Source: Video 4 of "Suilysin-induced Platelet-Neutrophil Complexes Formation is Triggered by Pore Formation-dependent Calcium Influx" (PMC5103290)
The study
The authors expose human blood or purified platelets to suilysin, a cholesterol-dependent, pore-forming toxin, and test how it affects platelet calcium, P-selectin release and the formation of platelet-neutrophil complexes.

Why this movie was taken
It is the vehicle control in a set of four calcium recordings; the others use recombinant suilysin, suilysin pretreated with cholesterol, and a non-hemolytic suilysin mutant. Purified human platelets from healthy donors were loaded with the calcium probe Fluo-8 (green, brighter when calcium rises), resuspended in HBSS with 2 mM calcium, and given PBS. The caption heading also mentions suilysin, but its description lists only PBS as the stimulus. Single panel, confocal time series (XYT) in a Petri dish. Frame interval, total duration and scale are not stated, and no clock is printed. The file has 50 frames, of which only about 3 are distinct.

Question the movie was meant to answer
Does the calcium signal in platelets change over time after PBS is added, and if so, in which cells?

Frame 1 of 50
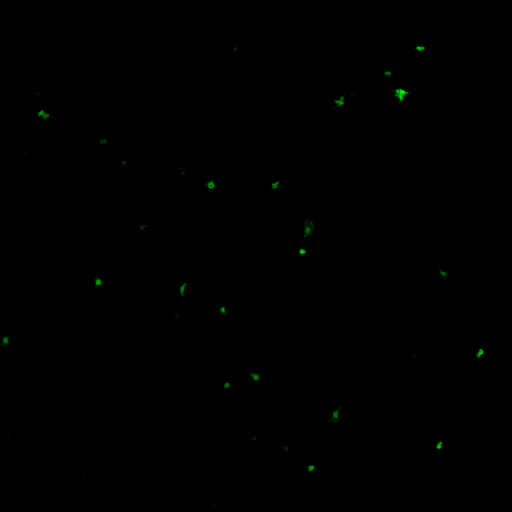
Each platelet here is a small anucleate cell that normally keeps its cytosolic calcium near 100 nM, as known from other work, by pumping it out across the plasma membrane and into the dense tubular system, its internal store. Agonists release that store and open store-operated channels; the calcium rise then drives shape change, granule secretion (including P-selectin exposure) and integrin activation. A pore-forming toxin could bypass this signalling by letting the 2 mM external calcium flow straight in. The PBS control asks whether adding fluid, handling or contact with the dish is enough to raise calcium.

At the start, the platelets are sparse, mostly single or in small clusters, and already differ in Fluo-8 signal: several are bright, others barely detectable. Some are compact, but a few have pointed projections or a dim skirt around a brighter centre, and one shows a ring with a dark middle. These shapes suggest that some platelets have adhered and begun to spread, so the population is probably not uniformly resting. Fluo-8 is a single-wavelength dye, so a bright cell may have higher calcium, more dye, more thickness or better focus. One frame therefore gives only a baseline, and whether PBS is already present is not stated.

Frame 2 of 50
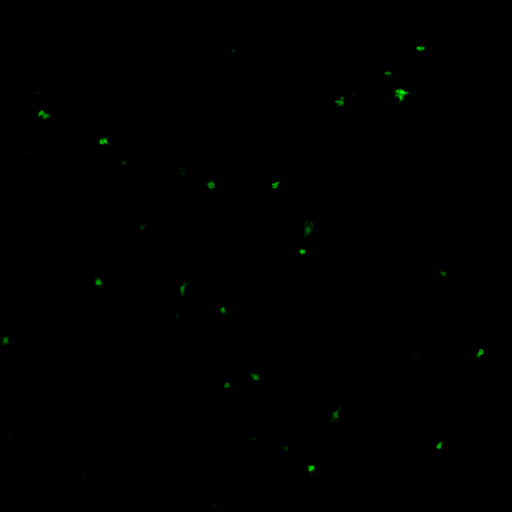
One platelet, or a touching pair, has sharply raised its cytosolic calcium, and three others have begun smaller rises. The two-lobed body was dim at the start and its Fluo-8 signal is now about five times higher, in similar proportion in both lobes. It has kept its place and rough outline and its neighbours show no matching jump, so calcium entering the cytosol explains this better than a new arrival or a focus shift. Another paired body, a small irregular platelet and a compact one gain about 30–50%, also in place. Most of the other well-lit platelets lose a few per cent, from calcium recovery, bleaching or both.

Four risers of such unequal size argue against a uniform response to PBS. They are probably platelets firing individually: in other work, adhering platelets fire asynchronously as integrin or other receptor signalling generates IP3, which empties the dense tubular system and opens store-operated channels. Local membrane damage could also let calcium in, and Fluo-8 cannot separate these sources. Whether the rises are brief or sustained is not yet clear.

The spread and spiky platelets dim slightly and keep their shapes, so those shapes need no new calcium rise now. One faint platelet shifts slightly, probably because it is loosely attached.

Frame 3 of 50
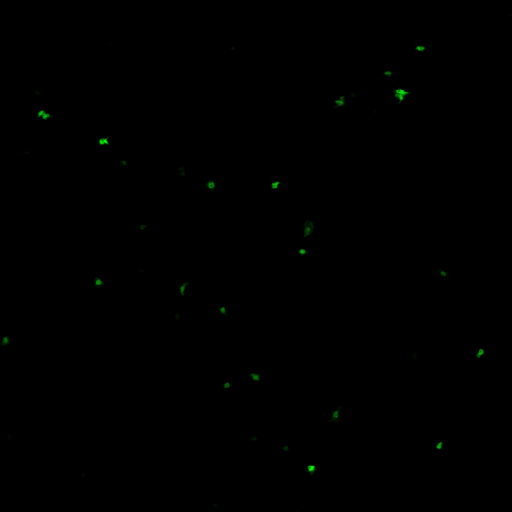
The same four platelets or pairs are still gaining calcium, while most others slowly lose Fluo-8 signal. The two-lobed body rises by about another quarter, to some 6.5 times its starting signal, so its fast jump is slowing but calcium is not yet falling. The other paired body, the small irregular platelet and the compact one each gain a further 20–25%, and now stand roughly 1.5 to 1.9 times above their start. Such a graded climb over successive frames fits calcium entry, store-operated or through a leak, outpacing the pumps; because the frame interval is unknown, it could equally be the rising part of one slow spike.

The four are scattered among platelets that do not rise, so released ADP or thromboxane is not detectably recruiting neighbours; these platelets are sparse, and any such mediators would probably be diluted. The ringed, spiky and skirted platelets dim by roughly 5–10% without changing shape, which may be calcium recovery, bleaching or dye loss. One faint, loosely attached platelet shifts again and dims, more likely from leaving the focal plane than from losing calcium. So far, PBS produces no shared calcium response, only a few individual ones.

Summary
Resting platelets keep cytosolic calcium low by pumping it outward and into the dense tubular system. As known from other work, activation releases this store and opens entry channels (PMC9600098), and the rise drives secretion and integrin activation. The PBS control tests whether this happens without toxin.

With no clock or frame interval, only frame numbers can be given; all 50 frames are distinct. At frame 1 the platelets already differ in Fluo-8 signal, and some have spikes or thin skirts, so they have probably adhered and begun to spread. A two-lobed platelet or pair rises about fivefold by frame 2, peaks at frame 3 at about 6.5 times its start, and is back near its starting signal by about frame 30. Three others rise 1.5- to 2-fold and peak by frames 3–6. From then on, platelets fire one at a time: about 22, including the two-lobed one, were already visible and dim before rising at least twofold in place, starting anywhere from frame 2 to frame 42. Some had stayed dim for many frames and then jumped within one to three. Most fade again after peaking, though the latest are still bright at the end.

Meanwhile more platelets become detectable in the focal plane, from about 29 bodies at frame 1 to about 71 at frame 50, probably by settling onto the dish. Most platelets that were bright at the start lose signal steadily, to about half by frame 10 and roughly a tenth by frame 50, and their thin edges fade from view.

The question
Yes, the calcium signal changes, but cell by cell. The responders are mostly dim platelets, some present from the start and some arriving later; those bright at the start mainly decline. Onsets are spread through the recording and show no link to distance between cells, so there is no synchronous wave of the kind expected if PBS itself activated the population. Total signal never rises more than about 4% above its start and ends near two thirds of it. In the companion recording with active suilysin, total signal climbs to about 2.7 times its start by frame 28 and then collapses; neither the cholesterol-treated toxin nor the mutant recording shows such a surge.

The PBS control is therefore not silent: individual platelets activate without a population surge. The moment of PBS addition is not marked, so these rises cannot be tied to PBS rather than to spontaneous or contact-triggered firing, and brightness is not a calibrated calcium level. The caption's mention of suilysin leaves some doubt about the condition, although its description lists only PBS.

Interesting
1. Thirteen of the 22 responders came into view after frame 1, arrived dim, and fired about 3 to 25 frames later. Contact with the dish may trigger release from the dense tubular system after a variable delay, which would also explain the asynchrony. The delay is visible, its cause is a guess. Adding platelets to passivated and fibrinogen-coated dishes, with and without integrin blockade, would test it.

2. The two-lobed responder rises in both lobes together, falls by about three quarters between frames 3 and 24, then changes much less. That plateau near its starting signal fits calcium recovery better than steady bleaching alone. If it is two platelets, contact or local ADP may couple them. Faster imaging with a membrane marker, with and without apyrase, would test this.

3. Spread, spiky and ringed platelets fade without a new calcium rise. They may be recovering from an activation before the recording, but bleaching and dye loss could contribute, since starting platelets also fade in the other recordings. The loss of spikes and skirts may be retraction or simply signal falling below detection. A calcium-insensitive dye and actin labelling would separate these.

